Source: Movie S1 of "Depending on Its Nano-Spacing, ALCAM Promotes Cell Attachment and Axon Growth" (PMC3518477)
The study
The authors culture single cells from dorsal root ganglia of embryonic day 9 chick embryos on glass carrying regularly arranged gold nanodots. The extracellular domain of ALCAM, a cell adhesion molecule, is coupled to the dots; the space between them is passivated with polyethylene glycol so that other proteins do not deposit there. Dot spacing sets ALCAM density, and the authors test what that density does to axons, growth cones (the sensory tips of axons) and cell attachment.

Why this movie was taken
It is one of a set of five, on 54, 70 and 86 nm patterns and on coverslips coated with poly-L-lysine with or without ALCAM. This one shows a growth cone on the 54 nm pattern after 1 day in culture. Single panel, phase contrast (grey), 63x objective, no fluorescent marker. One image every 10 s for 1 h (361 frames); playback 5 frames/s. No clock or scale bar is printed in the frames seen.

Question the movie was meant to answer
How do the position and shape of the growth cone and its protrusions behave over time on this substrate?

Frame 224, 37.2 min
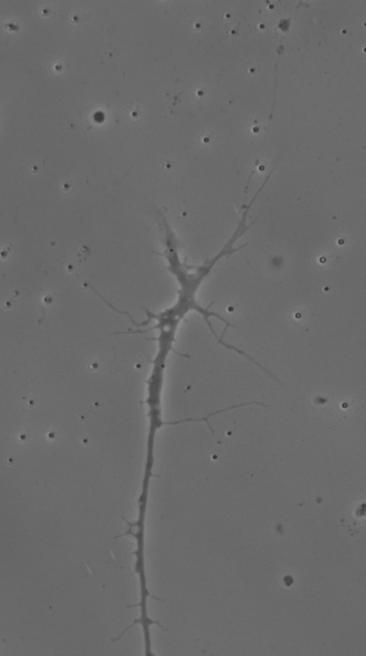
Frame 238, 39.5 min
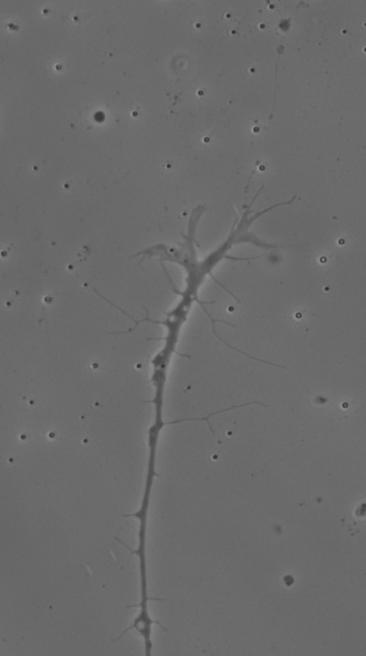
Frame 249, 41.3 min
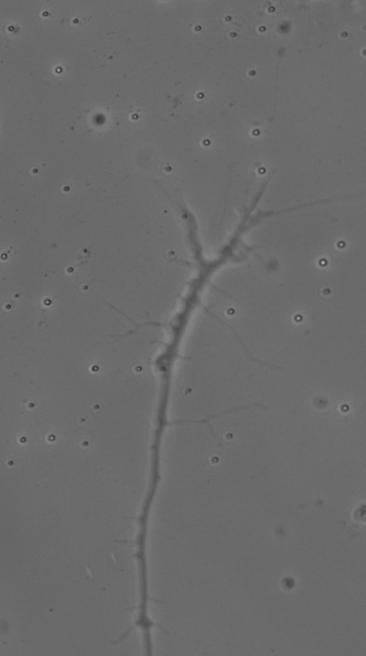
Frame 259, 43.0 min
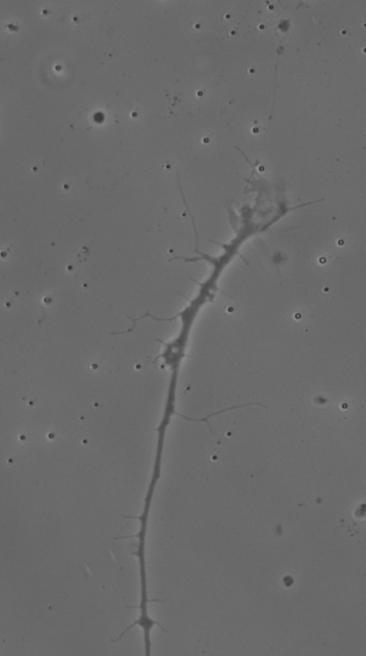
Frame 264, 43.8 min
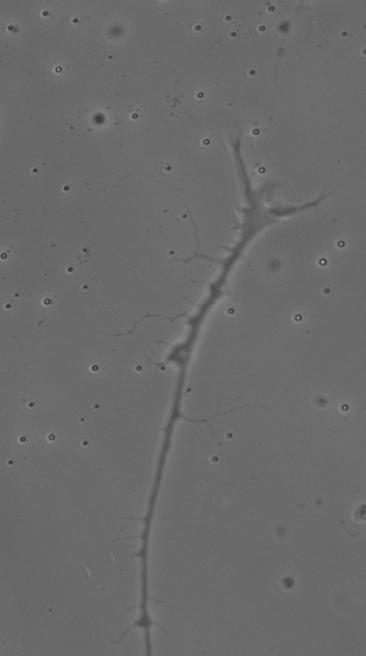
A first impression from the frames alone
The axon shaft shifts forward and sideways together, then tethers on both sides give way. Seen: between about 41 and 42.8 min the root of the branched right filopodium, the dark swelling ahead of it and the left filopodium's root all move forward and to the right by similar amounts, while the branched filopodium's branch point stays put. At 42.8 min the left outer branch is still attached; by 43.0 min it is gone and the lower right filopodium is essentially lost. The period is one of the faster advances. Inference: the arm's pull tows and straightens a curved shaft, loads the side anchors and breaks the weaker ones, so an advance burst may include bulk axon movement behind the cone. The order in time does not prove cause.

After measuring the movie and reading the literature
Axon swings sideways around tether losses
In one chick sensory axon the shaft behind the growing tip swung sideways, and its two largest jumps of 72 came within about 10-20 seconds of losing thin left-hand side threads, though what caused what is not settled.

A growing sensory axon is thought to be a taut cable, pulled by its growth cone and held by adhesions (established). The first reader proposed that in frames 247-259 the shaft was towed forward and sideways as one piece until tethers on both sides broke. No force was measured and no tether cut, so cause is untested, and all timing rests on three losses in one axon.

The sideways movement is real. Raw frames drift by up to 3 px in this window with the focus cycle, but after registration the distal shaft still moves 8.5 px right in frames 247-258, while the right filopodium's fork stays within 1 px and the shaft far behind barely moves. It is a swing about a fixed rear.

The forward part is weaker. The right root moves 7-10 px forward and slips back; the left root moves a few pixels; a short right spike shows no net advance; the swelling continues an older drift. Bulk advance is not shown.

The order differs too. The lower right filopodium detached at 254-255 after another filopodium swept onto it; the shaft then stepped left by 1.8 px. The left outer branch was lost at 258-259, in the same 10 s as a 4.7 px rightward step, the second largest of 72. The largest, 5.0 px at 263-264, came one frame before the far-left branch was lost; the step in that loss interval ranked only eleventh. Post hoc p is 0.008 without lag and 0.002 with one frame allowed. From 258 to 266 the distal shaft moved 13.4 px, more than before, then stopped.

I infer a taut shaft restrained by side filopodia, with pull and release acting together; 10 s frames cannot say which leads. An automatic loss census failed to find the visible left losses and gave only a weak correlation, so coincidence remains possible; these filopodia detach often (27 per h).

Among four other movies, one event in the 86 nm movie is comparable: a filopodium root at a shaft kink jumps about 40 px when an arm disappears. That axon also swings with its tether intact. The 70 nm movie gave no clear case, and the coated-glass shafts hardly moved.

The paper's time-lapse figures cover the growth cone and its protrusions, not the shaft. Sideways re-equilibration of a released axon is known. This is a modest new case; laser cutting single shaft filopodia at faster imaging would decide cause.

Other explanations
1. First reader's order: the arm tows the shaft, then anchors break (about 20%). For: drift precedes both left losses, and the rank-1 step precedes the far-left loss. Against: unequal landmarks; the right loss follows filopodium contact; the larger movement comes after the first left loss. Frames 10 s apart cannot separate this from release.
2. Coincidence: filopodia detach often (27 per h on 54 nm) and the shaft swings anyway (about 20%). For: only three losses; S3 swings with tether intact; weak census. Against: ranks 1 and 2 of 72 and matching signs.
3. Drift or focus artefact (about 3%). Forward motion is inflated by up to 3 px in raw frames, but the swing survives registration, is absent proximally and persists to frame 297.
4. Filopodium roots sliding on the shaft: probably contributes to the forward part. The right root moves 7-10 px forward while a left spike at y 432 stays, then slips back.

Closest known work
Nearest: PMC5478281 (opened by keyword), Smit et al. 2017, mouse olfactory axons: tension measured (mean 679 pN), a released axon shifts sideways to rebalance lateral force, and thin lateral protrusions attach to nearby axons and pull on them. Left as new: the same idea at a single axon's own filopodia on a substrate, with losses timed against shaft steps (one axon, three losses).
PMC4532915 (opened by keyword), Heidemann and Bray 2015: neurite outgrowths as anchored tension networks, citing Bray 1979 (not opened). Differs: no filopodium release in the passages read.
PMC5544698 (opened by keyword), 2017: chick sensory axons advance in bulk along their length. Differs: axial, not sideways, no tethers.
PMC4624864 (opened by keyword), 2015: DRG axon tension fluctuations attributed to stochastic adhesion dynamics. Differs: at the growth cone.
PMC3823856: abstract only.

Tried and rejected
Stage drift as the whole cause: rejected with three debris regions. Common forward translation: rejected by offset kymographs and root tracking, though automatic tracks of faint roots jump and only the branched right root is reliable. Ridge-based steps: jittery at 255-256, replaced by band cross-correlation. Automatic line-loss census: flagged 254 (right) but missed the visible left losses at 258 and 264, so not counted either way; zero-lag r = 0.23, circular-shift p = 0.03, and lag +4 gave r = -0.38. Growth cone advance: detection jumped by about 100 px, not used. Other movies: first run gave no output; S2 and S3 arrays had been saved, but S3 steps are noisy (SD 2.4 px); S4 and S5 measured later on proximal shaft only, from frames 150 and 120.

